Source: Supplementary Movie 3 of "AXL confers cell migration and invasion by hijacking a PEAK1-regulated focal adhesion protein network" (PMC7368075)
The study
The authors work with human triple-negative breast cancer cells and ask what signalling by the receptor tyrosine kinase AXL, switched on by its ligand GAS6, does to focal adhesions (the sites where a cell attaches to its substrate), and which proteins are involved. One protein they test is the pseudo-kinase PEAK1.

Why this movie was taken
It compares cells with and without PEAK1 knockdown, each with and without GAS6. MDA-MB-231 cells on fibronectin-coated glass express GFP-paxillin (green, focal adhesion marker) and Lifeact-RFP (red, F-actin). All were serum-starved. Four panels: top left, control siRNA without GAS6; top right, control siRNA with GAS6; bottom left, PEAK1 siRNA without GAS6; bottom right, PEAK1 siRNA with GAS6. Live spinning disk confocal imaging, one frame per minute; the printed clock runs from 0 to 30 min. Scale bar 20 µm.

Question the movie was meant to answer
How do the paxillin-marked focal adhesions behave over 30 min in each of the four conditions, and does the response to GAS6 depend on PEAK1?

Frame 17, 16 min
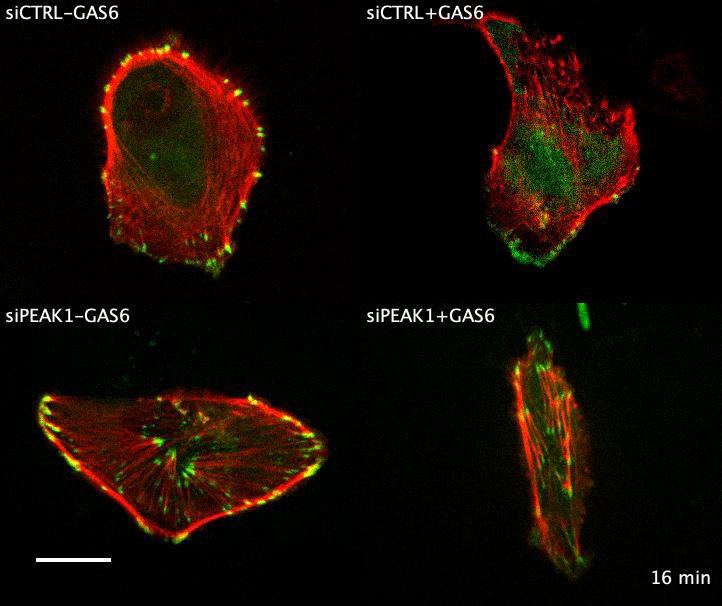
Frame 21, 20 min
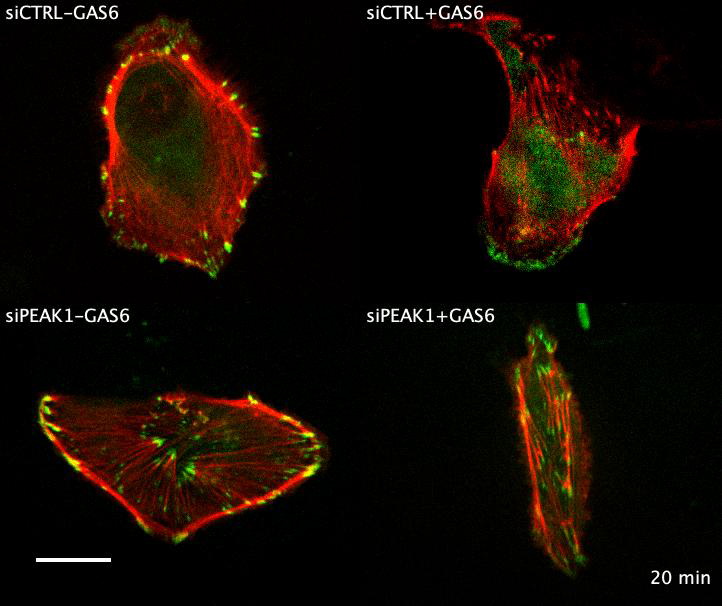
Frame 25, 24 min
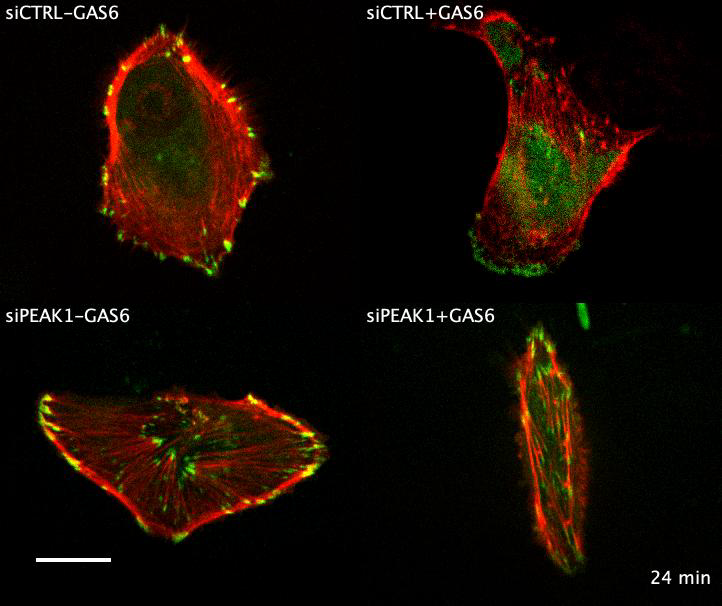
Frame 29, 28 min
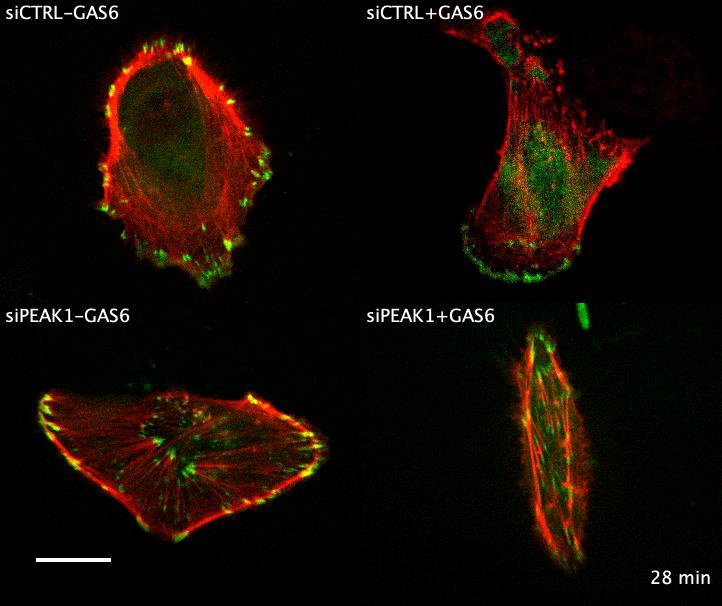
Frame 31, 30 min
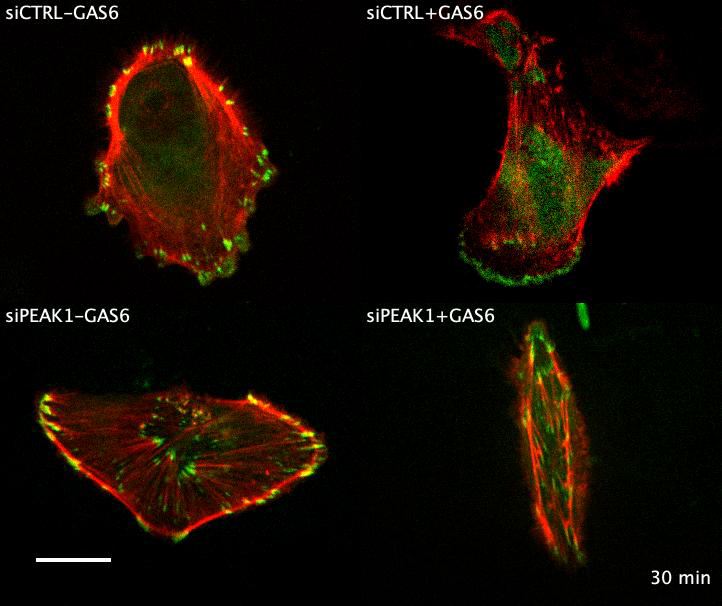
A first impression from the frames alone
A second adhesion-actin zone follows the front at a roughly fixed distance and condenses into a row parallel to the rim. Frames: a mixed paxillin-actin patch appears behind the front at about 14-16 min. It becomes an actin-bright band near 20-24 min, and at 28-30 min a row of paxillin spots lies there, roughly parallel to the rim. Against the scale bar, the zone stays about 10 µm behind the rim while both move forward, with a paxillin-poor, weakly Lifeact-labelled gap between. Fixed rim adhesions left behind would fall back as the front advanced, and the row sits on ground the rim crossed many minutes earlier. Established: transverse actin arcs and the lamellipodium-lamella boundary can template adhesions. Inference: the GAS6 front may have two adhesion zones, a rim of puncta that never mature and an inner contractile arc where contacts re-form. The notes treated the patch and the row as separate events.

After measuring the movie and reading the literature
Inner adhesion spots stay put behind moving front
In one GAS6-treated breast cancer cell, a row of three adhesion spots appears about 10 to 12 µm behind the moving edge, but the longer-lived spots stay at fixed places and most light up only minutes after the edge has passed, so this is not a zone that follows the front at a set distance.

This concerns one front of one cell. The GAS6-treated control cell pushes out an edge lined with paxillin. Behind it, as first reported, a mixed paxillin-actin patch appears at frames 16-18, an actin band at 20-24 and a row of three paxillin spots at 28-31, 10-12 µm from the edge and roughly parallel to it. The row is present in image brightness, so it is not a colour-compression artefact.

The proposal of one zone at a fixed distance is not supported. The actin band closes from 17.3 to 9.3 µm behind the edge, falls back to 14.4 µm and ends near 12 µm. While closing, it moves three times faster than the edge. Inner paxillin texture stays fixed on the glass, and spots recur at the same place more often than at the co-moving place, 24 against 11 of 59 two frames later. The control for this is weak, since the rim itself separates from a stationary pattern only at the longest lag, and a simple count of short tracks gives 10 for either model at the lowest threshold, 6 against 4 at a higher one.

What survives of the first reading is late assembly. Of six stronger lab-fixed tracks, five begin after at least four dark frames, 8-11 µm from the edge, on ground the rim had left; one is continuous from the rim. In the row itself, two of three sites are late. Dimming below detection cannot be excluded. Actin at the row peaks about 1 µm inboard of paxillin late in the movie, as at fibre ends, but actin was not consistently high when spots were born, so the actin trigger is unproven.

Fixed adhesions with a lamella advancing in cycles are known (PMC2535565). A ventral adhesive actin wave of similar speed remains a rival (PMC3206032). Transverse arcs fit poorly (PMC3718327).

No separate parallel row is seen in the four cells of the other two movies, though inboard adhesions occur in all four, including the AXL-inhibited cell. Nothing here ties the row to GAS6 or PEAK1. The figure for this experiment, Fig. 7f-h, shows early frames and adhesion timing, not this row; Figs 3 and 8 do not show it either, and the supplementary figures were not available. TIRF and a myosin marker would separate lamella from wave.

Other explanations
1. Pure stationary rim remnants (about 10% for the whole row). For: 1 of 3 row sites and 1 of 6 stronger tracks are continuous from the rim. Against: 5 of 6 are not; a contact dimmed below detection would look the same.

2. A distinct adhesion zone travelling with the front at a set distance, as first proposed (about 6%). For: tracks are born within a limited range of distances, 8.0-10.8 µm for the five late tracks, though the search window was itself 5.5-13 µm; co-moving track counts equal lab counts at the lowest threshold. Against: actin-band distance 9.3-17.3 µm, speeds differing threefold, lab-fixed texture.

3. Ventral adhesive actin wave (about 7%). For: band speed 1.15 µm/min, within the published 1.61±1.06; short-lived fixed spots; a band that fades and re-forms. Against: broad band at the lamella front, inconsistent actin at spot birth, one cell. TIRF is needed.

4. Dorsal ruffle, focus change or compression as main cause (about 5%). For: blocky chroma with edges at y 240, and slight sharpening of the rim at frame 29. Against: the row is in luma for 3-4 frames, and neither the other panels nor the upper part of the same cell sharpen.

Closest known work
PMC2535565 (passages read), nearest: most leading-edge adhesions are stationary; new adhesions form in the lamellipodium; the lamellum advances to the new row in cycles. Same: fixed contacts and an actin zone catching up. Differs: there the row is the most peripheral one; here, in one cell, it lies 10-12 µm behind a persistent rim, and 5 of 6 stronger tracks start after a dark gap. That gap and position are all that is left as new.

PMC3206032 (passages read): ventral F-actin waves, 1.61±1.06 µm/min, with paxillin and stationary integrin. Differs: TIRF, U2OS, random ventral sites.

PMC3718327 (review, passages read): dorsal fibres and adhesion maturation; transverse arcs move towards the nucleus and do not directly touch adhesions, which argues against arcs templating the row.

PMC5481797 (actin fronts in dorsal ruffles): search abstract only, not opened.

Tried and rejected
Compression: chroma is half-resolution and blocky, but the row survives in luma. Focus: no jump in other panels at frame 29; a small local change is not excluded. Fixed-distance band: rejected by edge-normal profiles. Co-moving spots: disfavoured by shift correlation and recurrence, not separated by track counts at the lowest threshold. Actin-triggered birth: tested, inconsistent. Diffuse-paxillin boundary as cell-body marker: failed, jumps between about 10 and 18 µm. Actin shift correlations beyond lag 2: too weak to interpret. Spot detector on Movies 1-2: about 100 spots per frame, many probably noise, cannot identify rows; later track run printed nothing. A check failed and was rerun as a check.

